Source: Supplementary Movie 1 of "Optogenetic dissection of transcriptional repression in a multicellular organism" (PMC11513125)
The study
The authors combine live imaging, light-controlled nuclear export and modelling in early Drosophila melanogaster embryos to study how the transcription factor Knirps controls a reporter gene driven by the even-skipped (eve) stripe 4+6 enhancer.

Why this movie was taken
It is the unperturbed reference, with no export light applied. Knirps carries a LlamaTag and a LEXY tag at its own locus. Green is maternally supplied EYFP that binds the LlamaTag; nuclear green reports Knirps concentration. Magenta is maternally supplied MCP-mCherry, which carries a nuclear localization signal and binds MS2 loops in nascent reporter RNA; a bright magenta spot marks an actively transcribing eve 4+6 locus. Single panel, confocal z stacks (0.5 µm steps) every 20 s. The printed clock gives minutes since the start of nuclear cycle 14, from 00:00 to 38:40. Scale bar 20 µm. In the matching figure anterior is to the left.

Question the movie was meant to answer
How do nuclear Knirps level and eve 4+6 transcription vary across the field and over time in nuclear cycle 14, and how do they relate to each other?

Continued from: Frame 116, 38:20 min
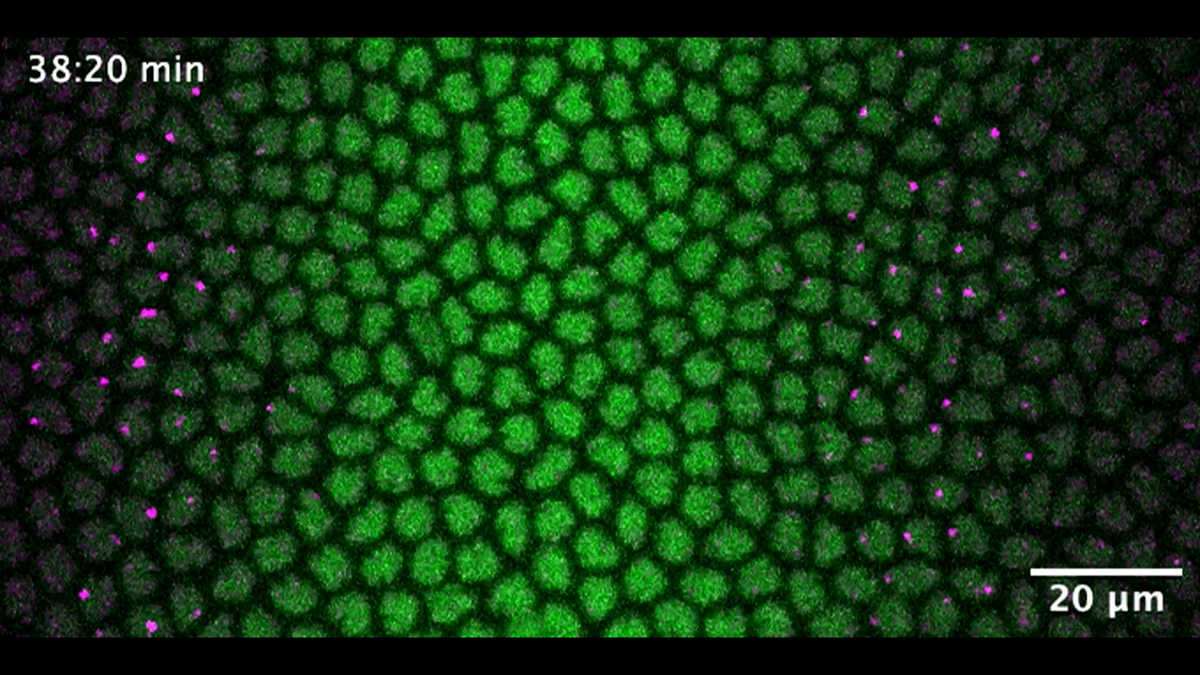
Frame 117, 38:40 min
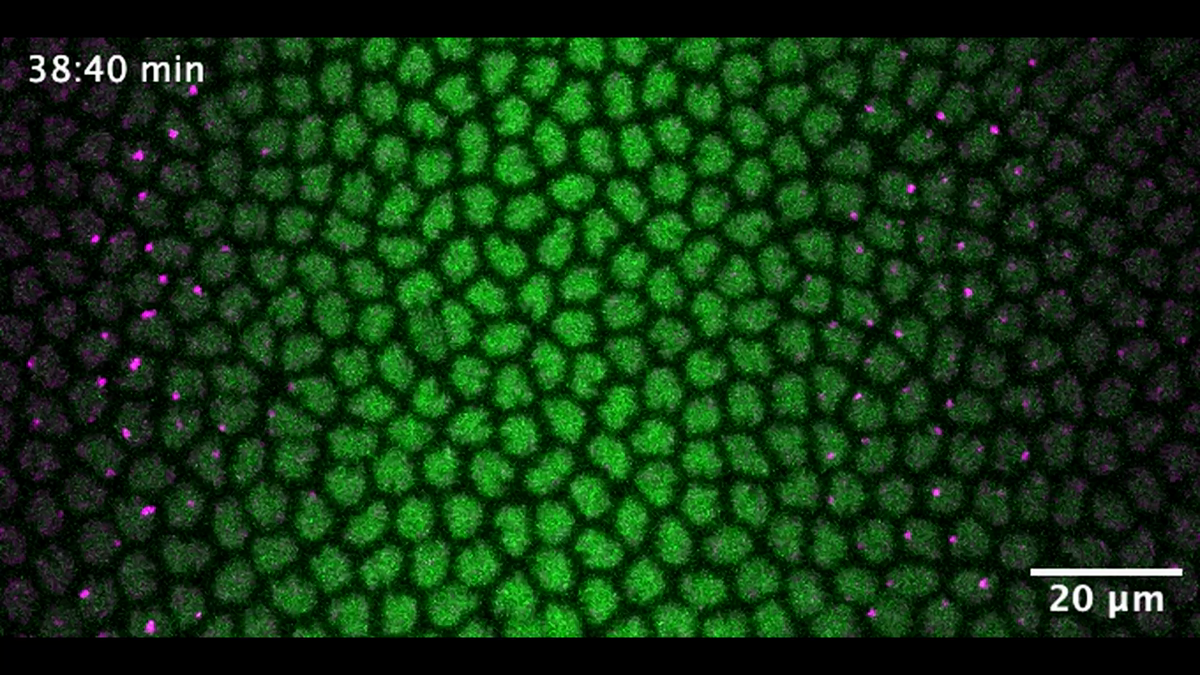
The system did not visibly change in these last 20 seconds. The same stripe 4 loci stay bright, the Knirps-rich gap stays almost silent, and nuclear EYFP keeps its mid-field peak with low flanks. Spots in both stripes look marginally weaker, which fits the decline already under way, but over one time step this is no larger than ordinary flicker. Such stability is expected: polymerases probably take minutes to clear the reporter, so even a locus that had just stopped initiating would keep its spot.

The movie ends with stripe 4 the stronger of two thinning stripes and the gap held shut under high Knirps. The timing and position fit Knirps repression, but this unperturbed embryo gives only a correlation. It cannot show whether continued Knirps is needed to keep those loci off, or whether they could restart if it left; exporting Knirps with light would test that directly.

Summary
The embryo turns graded Knirps into local silence of a broadly activated enhancer. At 00:00, nuclei held little Knirps-bound EYFP and virtually no active eve 4+6 loci. Loci multiplied from about 02:40, earliest in the posterior half and later on the anterior flank. By 10:00 about nine in ten middle and posterior nuclei were transcribing, while anterior nuclei were mostly silent. Knirps kept accumulating mid-field, and MCP-mCherry spots there weakened from about 16:40 while posterior ones held. The inter-stripe gap was open by 23:20 and nearly silent by 28:20, with active loci flanking it as stripes 4 and 6. A typical mid-field locus faded over about four minutes, probably combining falling initiation with polymerases clearing the gene.

Stripe 4's activity then moved forward across nearly stationary nuclei and narrowed by 38:20. Stripe 6 lost far posterior loci from about 25:00 and its core weakened after about 34:00. At 38:40 stripe 4 was the stronger of two thinning stripes and the gap mostly dark. Knirps and Hunchback are known to repress this enhancer directly (PMC10948998), and Hunchback helps bound stripes 4 and 6 (PMC4006794); Hunchback probably acts at the flanks but was not imaged.

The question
The movie answers the descriptive question clearly and the causal one only partly. Mid-field nuclear Knirps rises until about 33:20 and then levels off, falling away toward both flanks. On the posterior flank it nearly stops rising by about 23:20, so the band narrows from behind. Transcription first rises alongside Knirps (10:00), then falls where Knirps is high (23:20), leaving a sustained gap between two active stripes (33:20, 38:40). The relation therefore changes from shared rise to local opposition, as expected if Knirps must pass an effective level. That level is not the same everywhere: at similar EYFP, anterior-flank nuclei are silent more often than posterior-flank ones. Low Knirps is not sufficient for activity either: anterior nuclei are largely silent at 10:00, and far posterior ones at 38:40. Without perturbation, this movie cannot establish causality or reversibility. In the companion export movie, embryos with lowered nuclear Knirps keep more loci active while the control falls silent, which supports a causal role.

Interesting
1. Stripe 4's centre moves forward about 20 µm, roughly three nuclear rows, although its nuclei barely move (23:20 to 38:40). Inner loci shut off as Knirps builds there, while forward ones stay on or start, perhaps because anterior Hunchback retreats. I am confident of the shift, though narrowing and the edge of the field affect its size, and less of its cause. Imaging Hunchback, Knirps and MS2 together while tracking nuclei would test this.

2. Stripe 6 declines from its posterior edge and then in its core, where Knirps is steady or falling, and more than stripe 4 does. Posterior Hunchback or falling activation could contribute. I am fairly confident of the decline: late nuclear MCP haze falls by only about 15% between 33:20 and 38:20, whereas the stripe's core brightness halves. Depth-corrected imaging, longer recordings and reduced posterior Hunchback would separate the causes.

3. The same nuclear Knirps level silences the two flanks unequally. At 23:20, in a matched intermediate EYFP range, about 32% of anterior-flank but 72% of posterior-flank nuclei were active, and a similar difference remained at 33:20. Hunchback adding to Knirps anteriorly, or stronger activation posteriorly, could explain it. Confidence is moderate: this is one embryo and displayed brightness, although similar MCP haze on both flanks at 23:20 argues against a simple depth effect. Co-imaging Hunchback and lowering Knirps by graded export across the whole band would test it.

